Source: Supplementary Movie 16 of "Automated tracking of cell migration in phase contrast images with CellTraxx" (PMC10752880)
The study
The authors present CellTraxx, a free program that finds and follows unlabelled cells in phase contrast time-lapse images, and test it on several human cell lines and migration assays.

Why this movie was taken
It is one of three replicate wells of the HGF-treated condition in a random migration test; an unstimulated well is shown in a separate movie. PC-3 cells (human prostate adenocarcinoma, from a bone metastasis) were seeded sparsely and given hepatocyte growth factor (HGF, 50 ng/mL; time of addition before imaging not stated). Single panel, phase contrast, no fluorescent label, Incucyte S3, 10X objective, one image every 10 min for 10 h (61 frames, no printed clock). The colours are software overlays: a dot marks the detected centre of a cell in an accepted track, and the line behind it is its path so far. Colours only distinguish tracks. Cells without an accepted track have no dot. The thin grey rectangle is probably the analysis border. Scale bar 100 µm.

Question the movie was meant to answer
How do PC-3 cells move and look over time in the presence of HGF, and how well does the software follow them?

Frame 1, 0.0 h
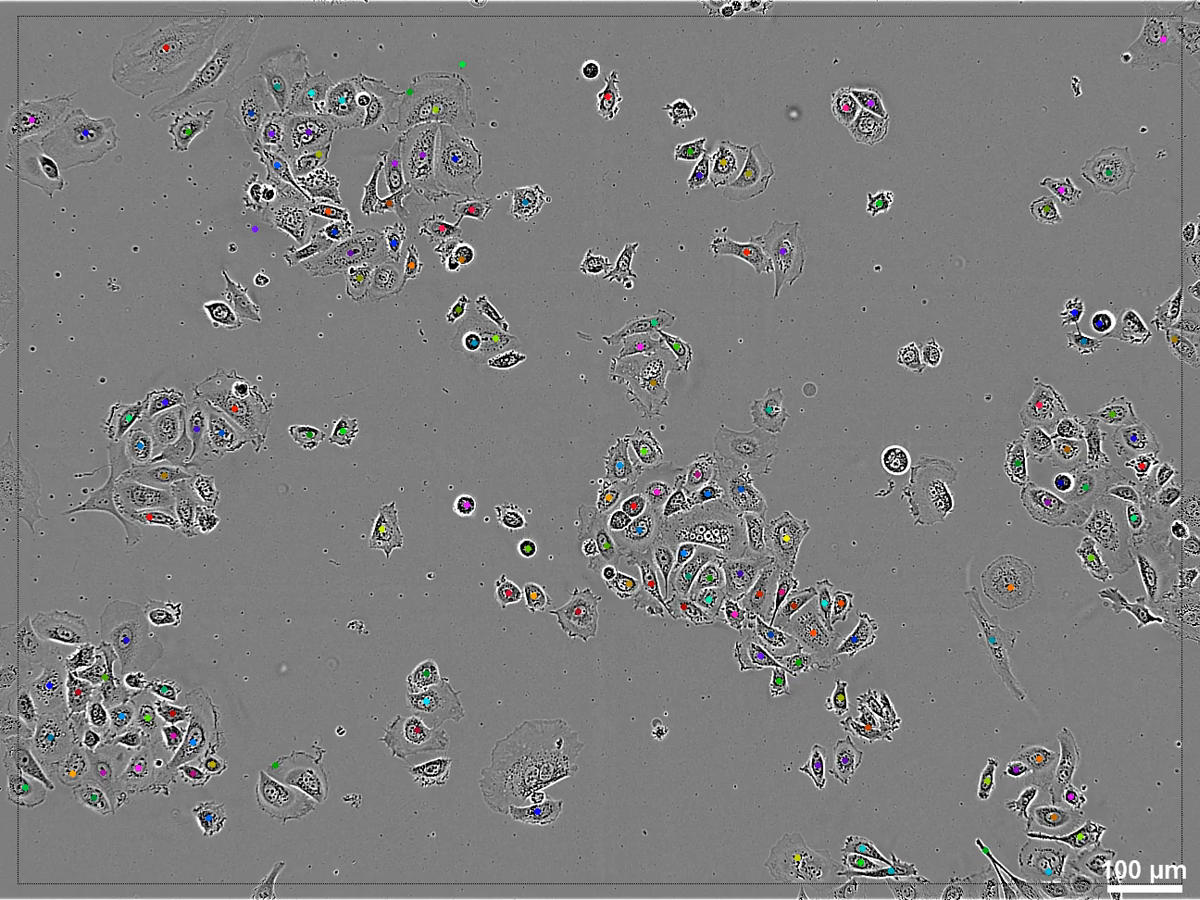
PC-3 cells are bone-metastasis-derived prostate carcinoma cells that crawl by pushing out actin-rich lamellipodia, gripping the substrate through integrin adhesions and pulling the rear forward with myosin. HGF binds the receptor tyrosine kinase MET; in other epithelial and carcinoma cells this drives Ras–ERK, PI3K and Rac signalling, which promotes protrusion, loosens cell–cell junctions and can scatter colonies. The movie asks how these cells move and look over 10 h with HGF, although its effect can only be judged against the unstimulated well.

At the start, the population is only partly dispersed: several islands of touching cells, some tightly packed, sit among pairs and single cells with plenty of free substrate to explore. Most cells have attached and spread, but unevenly. Small, compact cells with ragged, spiky margins, probably ruffles and short protrusions, lie beside very broad, flat cells, possibly polyploid, and a few spindle-shaped ones. Scattered round, phase-bright cells have little substrate contact; they could be in mitosis, poorly attached or dying, and one frame cannot say which. Likewise, elongated shapes suggest polarity but not yet movement. Most dots lie on cell bodies, yet a few mark apparently empty substrate, so not every track should be read as a cell.

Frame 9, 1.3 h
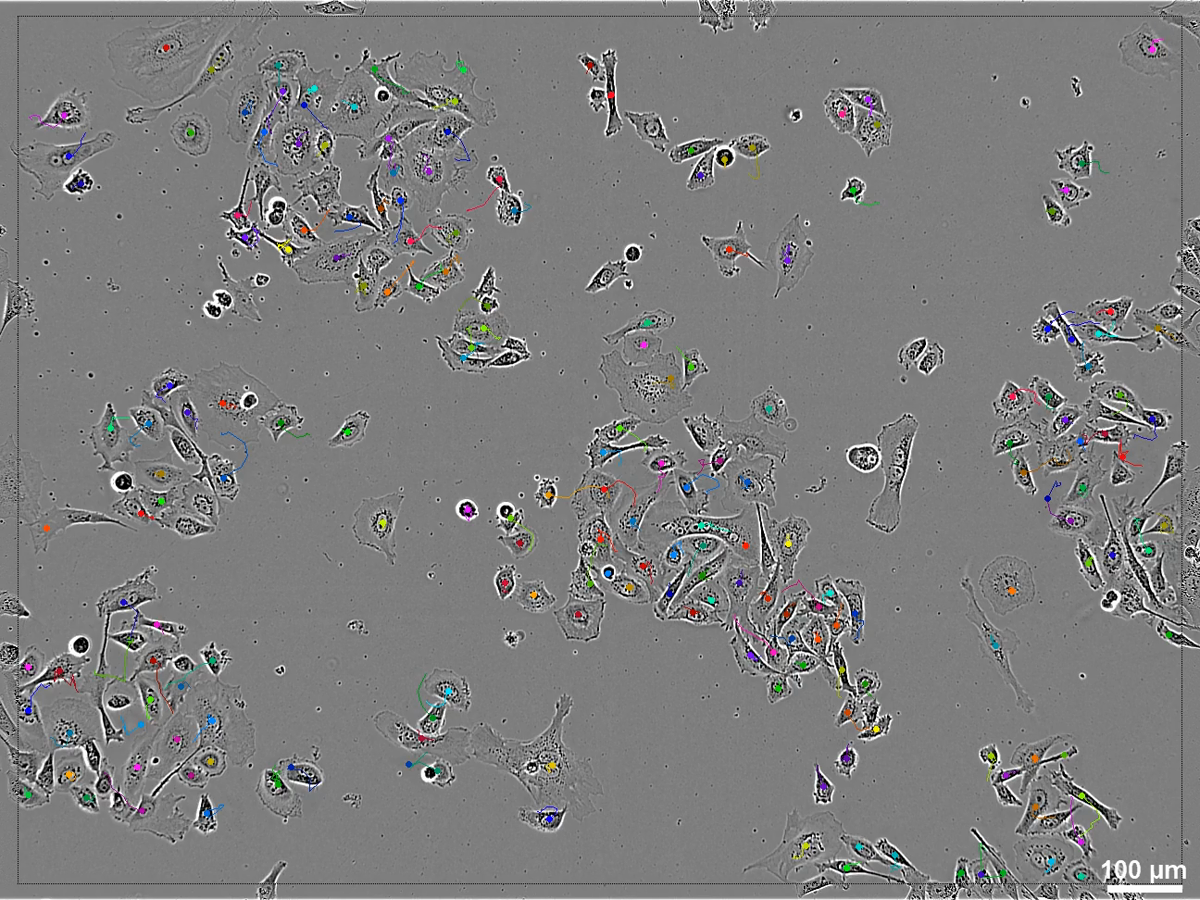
The population is now actively crawling, and its islands are loosening rather than breaking up. A cell at the edge of the central island moves steadily outward by roughly 80 µm, about 1 µm/min. Another leaves the upper island but soon meets a single cell, so contacts are remade as well as lost. Many cells stretch into spindles, probably as Rac-driven protrusion outpaces myosin-driven release of the rear. This fits MET signalling, but PC-3 cells carry active MET even without added HGF [PMC3418572], so the cause stays open. Motility is uneven: several very broad cells barely travel, while one flattened cell, in which two nuclei are visible, narrows into a column and another extends a large lobe.

Several rounded cells prove to be mitotic. One beneath the upper island splits within minutes and its daughters have respread by about 1.2 h; a spread cell left of it, below the same island, rounds at 0.2 h and appears as a pair only at 1.3 h, about 70 min later. A large, vacuole-filled round cell right of the central island behaves differently: at 1.2–1.3 h it begins to bulge a smooth, granule-free lobe, more like a giant bleb than cleavage.

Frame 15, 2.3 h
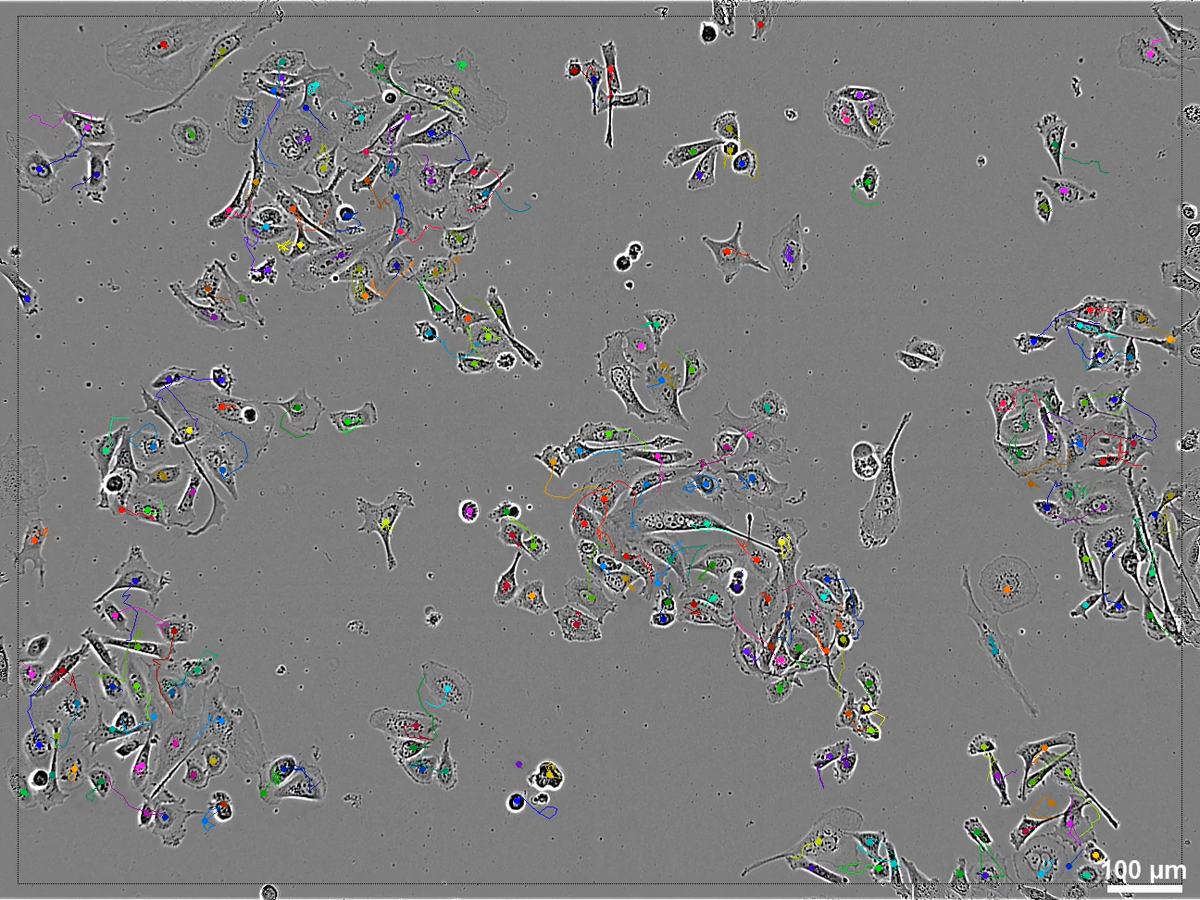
Crawling and division now overlap, and the islands are rearranging without dispersing. The cell that left the central island turns back along its margin, and the cell that left the upper island returns to it with its new partner. HGF–MET signalling may raise motility, but these contacts are not simply lost. The column-like cell draws one end into a thin tail behind a broad lamella, probably because its rear adhesions release slowly.

The large lobed cell rounds up within about 10 min, leaving only fine retraction fibres where its broad footprint was, and stays round until about 2.2 h. It now looks lobed, as in cleavage; its size fits polyploidy, but the daughter number is unclear. Its small neighbour rounds separately at 2.2 h. In the central island, a cell rounded by 1.7 h becomes a pair at 2.3 h, so mitosis there takes roughly 40 min. Daughters in the right-hand island respread by 2.0 h as adhesions reform. The vacuole-filled round cell keeps its smooth bulge without pinching apart and has outlasted this, making normal mitosis unlikely.

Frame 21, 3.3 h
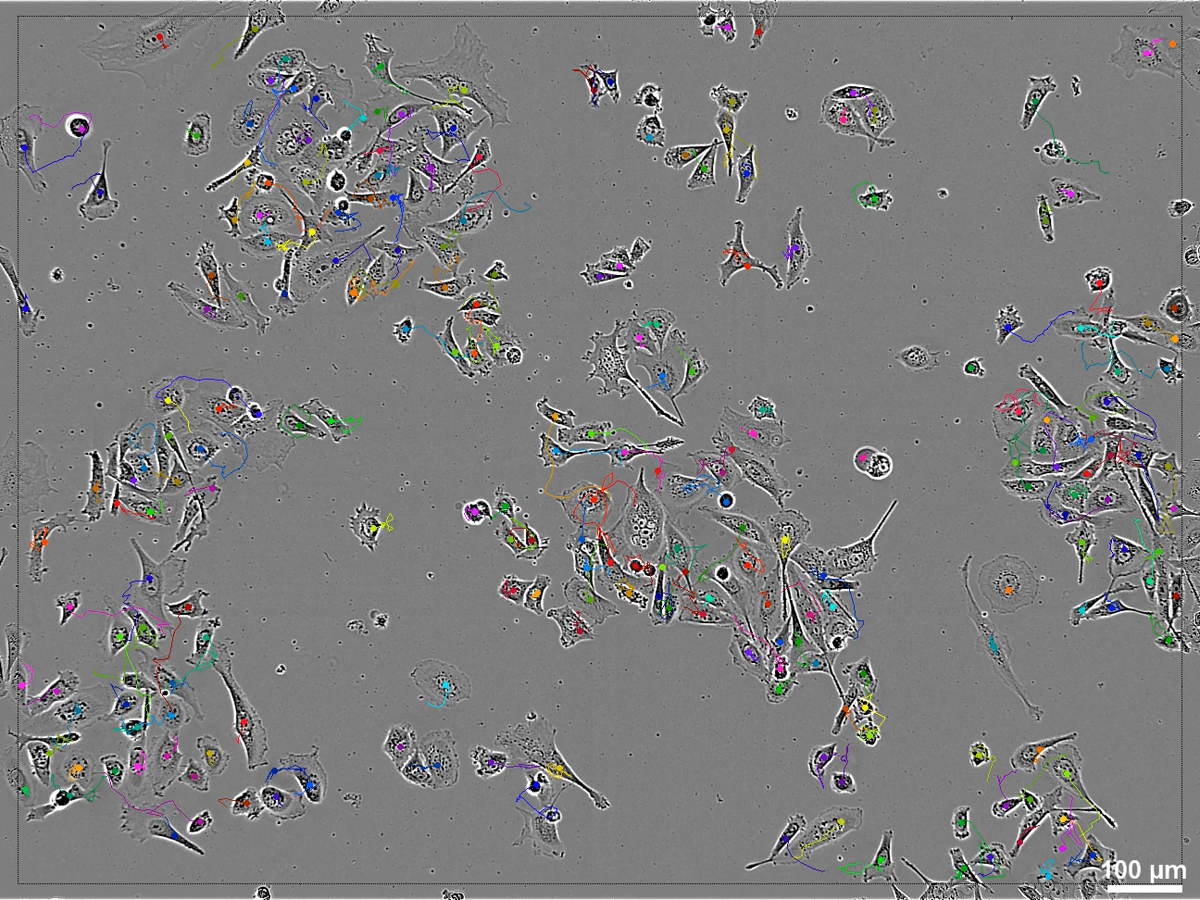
Division is now feeding new cells back into the crawling population. The large cell below the central island has split by 2.5 h and its parts begin respreading by about 2.7 h. At 3.3 h they are at least three cells: a broad branched one, a small spiky one crawling away and a flat one. The neighbour that rounded at 2.2 h is still round beside them and is not one of the three. This supports a multipolar division of a polyploid cell. A cell at the upper left rounds by 2.8 h and stays round, probably entering mitosis.

The column-like cell shows how strained rears resolve: it retracts its tail by 2.7 h, then crawls into the central island, where it draws out a new one. Within that island, the giant cell full of large round inclusions had stretched into a long tailed form; it retracts the tail by 2.7 h and becomes compact by 2.8 h, so this elongation is reversible, probably set by the balance of protrusion, adhesion and contractility. An isolated cell alternates between spindle and compact, spiky forms with little net travel. HGF-treated cells can therefore remodel vigorously without sustained migration, and the islands still gain contacts.

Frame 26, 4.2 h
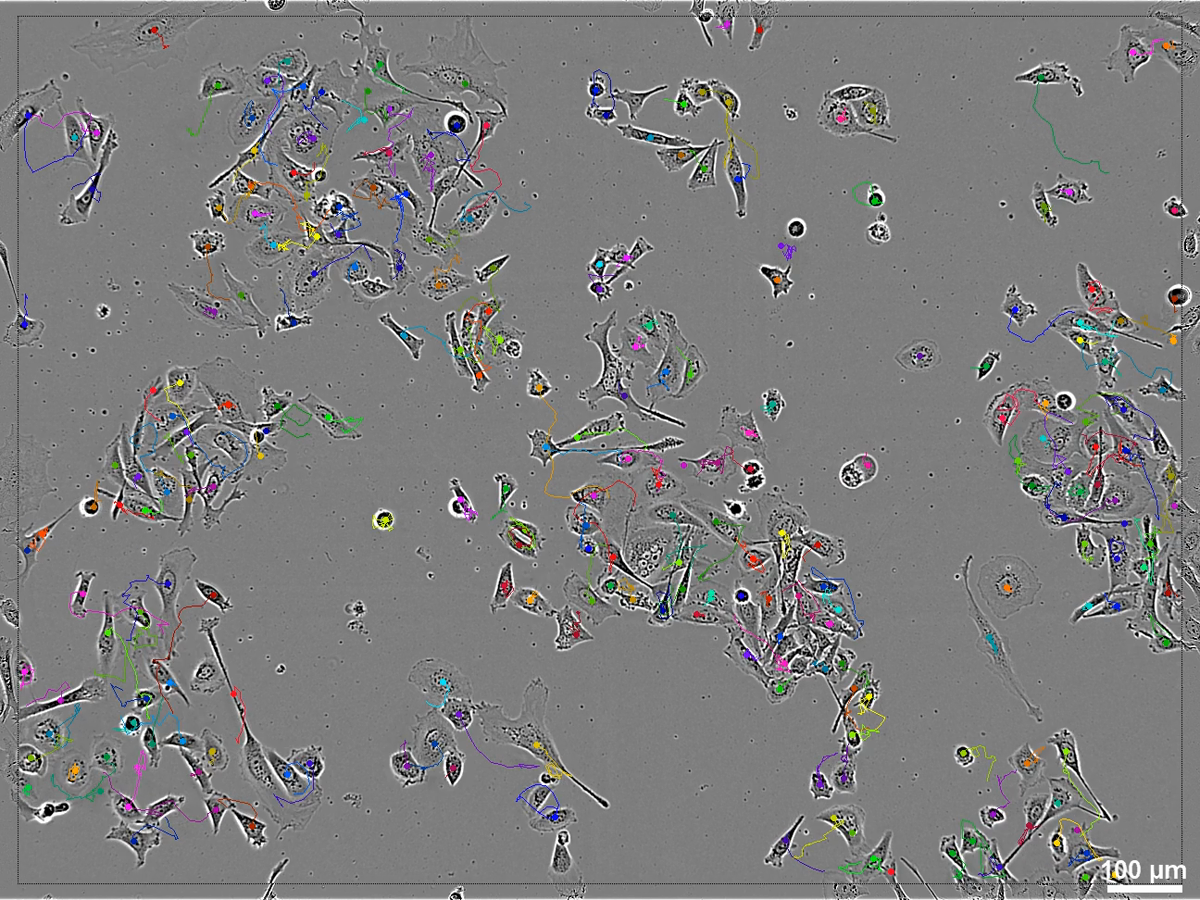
The population is cycling through rounding, division and renewed polarity while still crawling. The upper-left cell that rounded by 2.8 h is replaced by a spread pair at 4.2 h, supporting mitosis. At the central island's upper right, a spread cell contracts by 3.5 h, is round by 3.7 h and forms a pair by 4.2 h, close to the earlier 40-min estimate. Below that island, the neighbour that rounded at 2.2 h gives way to two spread cells only by 4.2 h, so its division was slow. A large cell in the upper island rounds by 3.5 h and is still round; the isolated spiky cell rounds by 3.7 h. Both are probably mitotic, but neither has visibly divided. The bulging round cell right of the central island never respreads, so death is plausible.

Above and right of that island, one of two neighbours rounds by 3.8 h and the other elongates, then shortens into a compact body between 4.0 and 4.2 h, either because its rear adhesions release or as the first step of mitotic rounding. At lower left, a long cell advances into contact with neighbours while its thin tail stays anchored, so HGF-treated cells still gather as well as separate.

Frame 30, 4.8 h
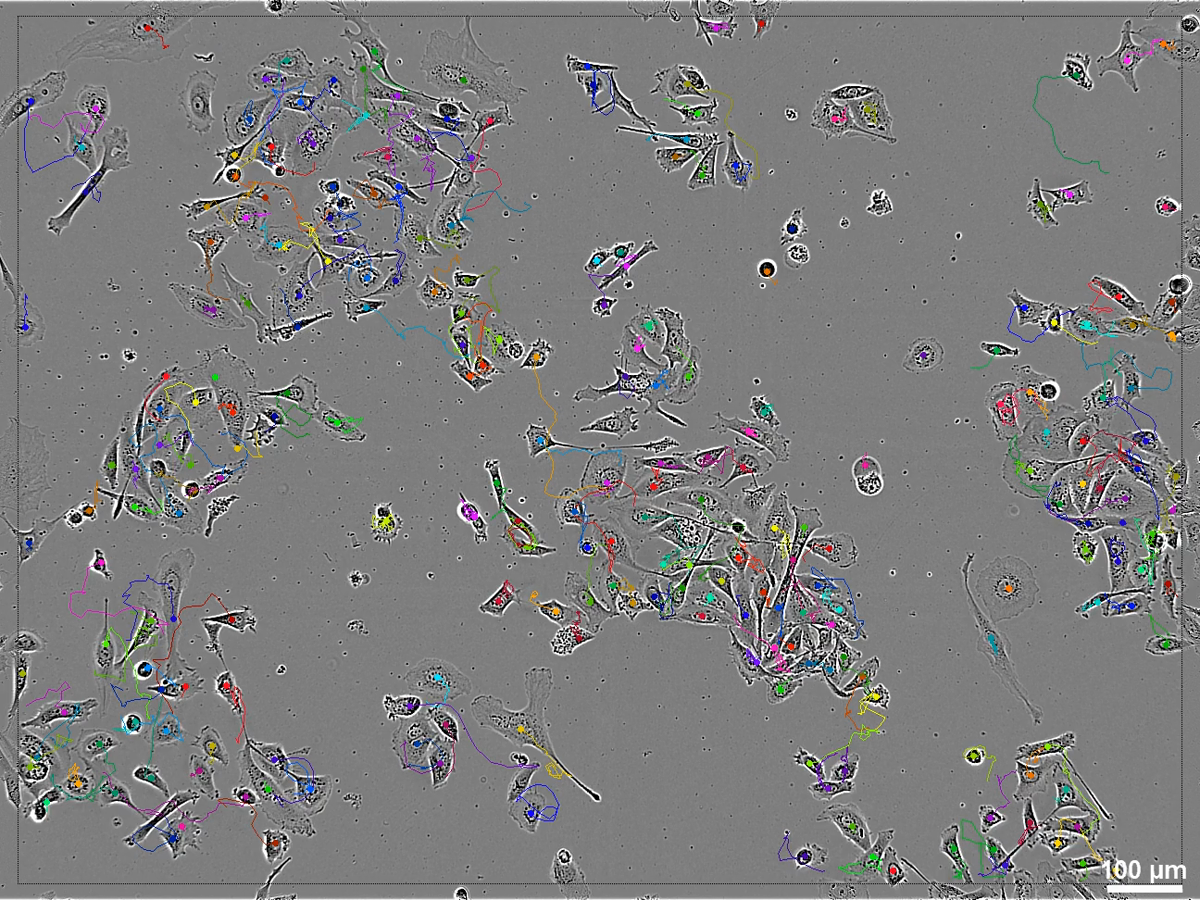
The crawling and dividing cycle continues, now dominated by cells letting go of old attachments. Just above the central island, a branched cell narrows its upper lamella into a thin rod by 4.5 h and has withdrawn it by 4.8 h, probably as Rac-driven protrusion fades there while myosin keeps pulling. The long lower-left cell loses its anchored tail and shortens into a compact, spiky body, so its earlier advance was not sustained.

The pair at the central island's upper right flattens by 4.7–4.8 h, confirming that these daughters can rebuild adhesions within about half an hour. A rounded cell at the left island's edge becomes a pair by 4.7 h. The large round cell in the upper island gives way to smaller, compact profiles, consistent with division though neighbours obscure the count. The isolated cell left of the central island, round since 3.7 h, turns two-lobed by 4.7 h, but the lobes are still joined as they flatten at 4.8 h, so cytokinesis is not assured. The cell that had shortened above and right of the central island is fully round by 4.3 h, which suggests that its shortening began mitotic rounding. The bulging round cell still has not respread.

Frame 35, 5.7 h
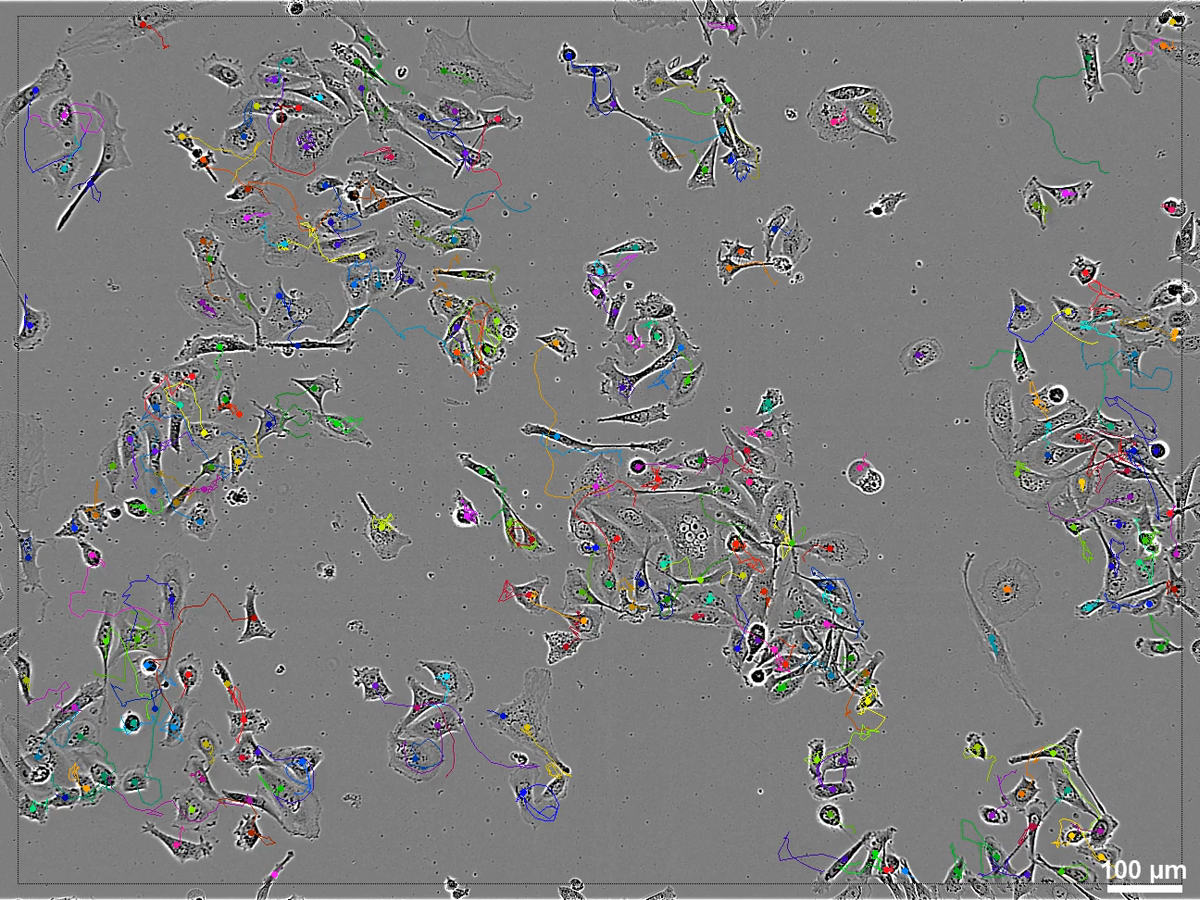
The population keeps pairing division with abrupt changes of grip on the substrate. The solitary cell that rounded above and right of the central island divides by 5.0 h, confirming mitosis. By 5.3 h its progeny extend processes, and by 5.7 h one is a spread, branched body joined by a thin strand to neighbouring cells; whether that strand is a cytokinetic bridge or a migratory process is unclear. Division is not always completed: left of the central island, the two joined lobes of the isolated cell flatten into one attached body that draws out a long, thin process by 5.5 h, as expected if cytokinesis failed. At the central island's upper edge, a tailed cell rounds by 5.7 h, probably entering mitosis.

The broad, branched cell below the central island, one of the giant cell's progeny, retracts its long tail, probably as rear adhesions yield to myosin tension. Above the island, a spindle cell stays stretched, so its rear probably still grips. Elongated cells also now bridge the gap between the upper and left islands, further evidence that HGF-treated cells make contacts as well as lose them. The bulging, vacuole-filled body remains unchanged, making death more likely.

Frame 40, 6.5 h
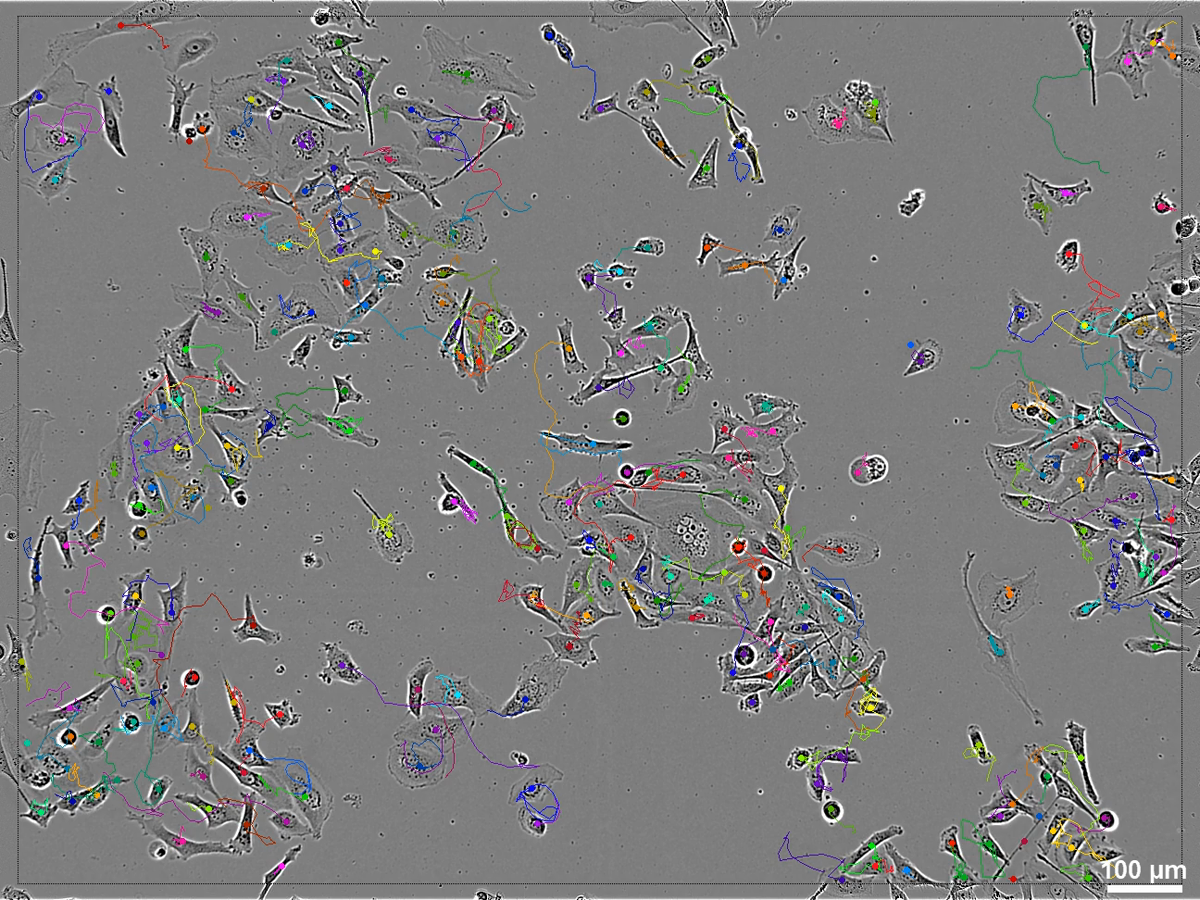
Cells are now releasing anchored processes, and some of the contacts built earlier prove temporary. Above the central island, the long spindle shortens from roughly 190 to 120 µm by 6.5 h and becomes spiky-edged, as expected if its end adhesions yield to myosin tension. The elongated cells between the upper and left islands also draw apart, so the bridge noted at 5.7 h did not last. Below the central island, the broad cell, its tail withdrawn, moves up to the island's edge: letting go frees cells to separate or to join.

A shorter spindle nearby is round by 6.2 h and stays round, probably entering mitosis, and several lower-left cells round up too. At the central island's lower edge, a large cell contracts at 5.7 h, is round by 5.8 h and has not divided. The rounded cell at the island's upper edge also remains undivided after about 50 min, slightly longer than the earlier 40-min estimate, so delay is possible. The bulging body keeps one smooth, clear lobe beside its granular part and has neither separated nor respread, which favours death over arrest without proving it.

